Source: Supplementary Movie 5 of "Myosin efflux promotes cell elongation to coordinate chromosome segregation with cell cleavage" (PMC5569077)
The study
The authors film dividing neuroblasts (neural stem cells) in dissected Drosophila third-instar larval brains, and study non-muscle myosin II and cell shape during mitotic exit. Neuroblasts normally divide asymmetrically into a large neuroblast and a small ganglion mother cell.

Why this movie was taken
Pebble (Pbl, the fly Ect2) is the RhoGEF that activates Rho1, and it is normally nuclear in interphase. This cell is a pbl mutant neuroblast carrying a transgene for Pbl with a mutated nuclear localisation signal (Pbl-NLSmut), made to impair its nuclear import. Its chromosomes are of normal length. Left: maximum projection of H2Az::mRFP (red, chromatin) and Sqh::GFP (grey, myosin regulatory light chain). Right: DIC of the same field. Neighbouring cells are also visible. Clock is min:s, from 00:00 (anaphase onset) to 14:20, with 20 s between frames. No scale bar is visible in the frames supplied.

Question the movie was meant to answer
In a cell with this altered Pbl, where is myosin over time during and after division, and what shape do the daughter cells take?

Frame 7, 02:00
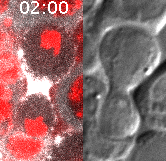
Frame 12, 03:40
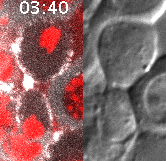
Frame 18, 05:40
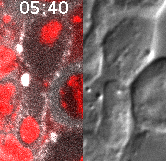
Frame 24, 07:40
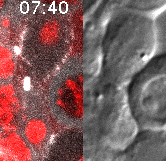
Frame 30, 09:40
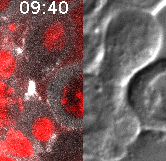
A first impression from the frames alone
Flank myosin persists about four minutes after ring compaction, then drops in about 20-60 s as the nucleus starts to expand. Seen: Sqh lines both flanks through 07:40 without the smooth decay bleaching would give. It falls sharply by 08:00-08:40, and the H2Az region becomes larger and more granular from about 08:20. Known: wild-type cortical myosin also leaves near nuclear envelope reassembly. Inference: the switch-like loss looks more like a cell-cycle or nuclear-import threshold than passive turnover. It is surprising because this Pebble is meant to be import-impaired, so either residual import or a brake that does not need Pebble import ends the phase.

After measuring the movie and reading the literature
Flank myosin falls near nuclear expansion, once
In the one filmed fly neural stem cell with an import-impaired Pebble, myosin on two parts of the larger daughter's edge falls within about 20-40 s, within a minute of its nucleus starting to swell, but it is not fully lost, and the prolonged myosin and its usual link to nuclear rebuilding are already in the source paper.

The mechanism cannot be tested here: there is one Pbl-NLSmut cell and no reporter of import, Rho or Pebble. The wild-type test of a 'switch' also came out against it.

When a neuroblast finishes dividing, myosin spreads from the ring over both daughters and then leaves. The source paper argues that it leaves because its activator, Pebble, enters the rebuilt nucleus. In this cell Pebble enters poorly, and the first reader saw flank myosin persist and then drop as the nucleus began to swell.

A fall is present in 1 of 1 cell. Relative to cytoplasm, the right flank goes from 1.77 to 1.27 and the upper-left from 3.51 to 2.46 between 07:40 and 08:00. A second tracing method agrees and a mock path through cytoplasm does not drop. Within frames 12-36 a step fits better than a line. Two unlinked traces would share such a drop with p = 0.03-0.04, but 0.09 if the rest of the movie is included, where the upper-left decays more like a line. Bleaching cannot explain the fall; a small focus change is not excluded, since DIC sharpens then.

Other measurements limit the claim. The lower-left flank empties three minutes earlier, and myosin remains and flickers after 08:00. Nuclear growth starts near 07:20 (06:50-07:50), at or before the fall, while texture changes gradually; clipped red weakens both. The smaller daughter loses flank myosin earlier without measurable nuclear growth. In the one wild-type cell measured, loss takes longer, a line beats a step, and myosin leaves near the end of nuclear growth rather than its start.

The paper covers most of this. Figure 6a shows this cell, with its myosin bar ending about two minutes after the fall once a one-minute clock offset is allowed. The text reports prolonged myosin and flashes in this genotype, and says import is impaired but not prevented. Supplementary Figure 6 correlates myosin loss with nuclear import in non-mutant cells. Supplementary Figure 7 shows the mutant protein mainly cytoplasmic. A later paper repeats the wild-type link.

Best reading, about 45%: a delayed normal shutdown with leaky import. A trough in pulsing myosin, a brake independent of Pebble import, and a focus change remain. What is left as new is a one-cell timing of nuclear growth against partial myosin loss in this mutant, too little to claim a switch or a cause.

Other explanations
(1) One trough in pulsing cortical myosin, not the end of the phase; about 25%. For: the paper reports flashes in this genotype, later flicker and spike, authors' later end, joint-drop p = 0.09 over the whole tail. Against: both sectors stay lower for about 4 min.
(2) An end signal not needing Pebble import (mitotic kinase decline, a Rho GAP, import of another protein); about 15%. For: the phase ends though Pebble is mostly cytoplasmic. Against: no direct evidence; in human cells an NLS-mutated Ect2 is completely stabilised against APC-Cdh1 (PMC3158779), so degradation is a weak version.
(3) Focus, rotation or projection change; about 15%. For: DIC sharpness rises at frames 24-26. Against: frame shift below 0.7 px, clipped midbody unchanged, two opposite sectors, cytoplasm-normalised.
(4) Uniform bleaching: rejected for the fall (flat plateau, ratio to cytoplasm).

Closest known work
Nearest: PMC5569077 (source, opened): same cell and genotype, prolonged myosin that ends, and coupling of its end to nuclear import in non-mutant cells. Left as new: only a single-cell timing of nuclear growth against partial myosin loss in Pbl-NLSmut. PMC10238489 (opened, passages): wild-type neuroblasts, myosin leaves the cortex concomitantly with nuclear envelope reassembly; Pbl-B enters the nucleus before Pbl-A; passages read test no NLS mutant. PMC3158779 (opened, passages): human Ect2 degradation needs nuclear localisation; no cortical myosin timing. PMC3763371, PMC4359025 (abstracts only): Ect2/Pbl nuclear exit activates myosin at mitotic entry. PMC6706241 (abstract only): Cdk1 remains active in anaphase; an alternative timer.

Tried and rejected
Tests the claim needs: (a) second Pbl-NLSmut cell: cannot be run; (b) import, Rho or Pebble reporter: cannot be run; (c) wild-type step: run, came out against (line beats step, 0 of 1); (d) chance of a joint two-flank drop: run, borderline, p = 0.03-0.04 in the chosen window and 0.09 overall; (e) nuclear order: run, growth at or before the drop; (f) bleaching and drift: run, rejected; focus not fully excluded.
My earlier by-eye statement that wild-type loss is equally abrupt is withdrawn: measured, it is faster at the end but not a step. First nuclear segmentation merged objects and was dropped. The figure-movie clock offset is by eye. In Movie 1 frames 26-41 of the left cell are frozen and were excluded; its frame 1-6 nuclear areas are off-target and unused. Five literature searches found no paper timing nuclear import against myosin in an NLS-mutant Pbl/Ect2 cell.

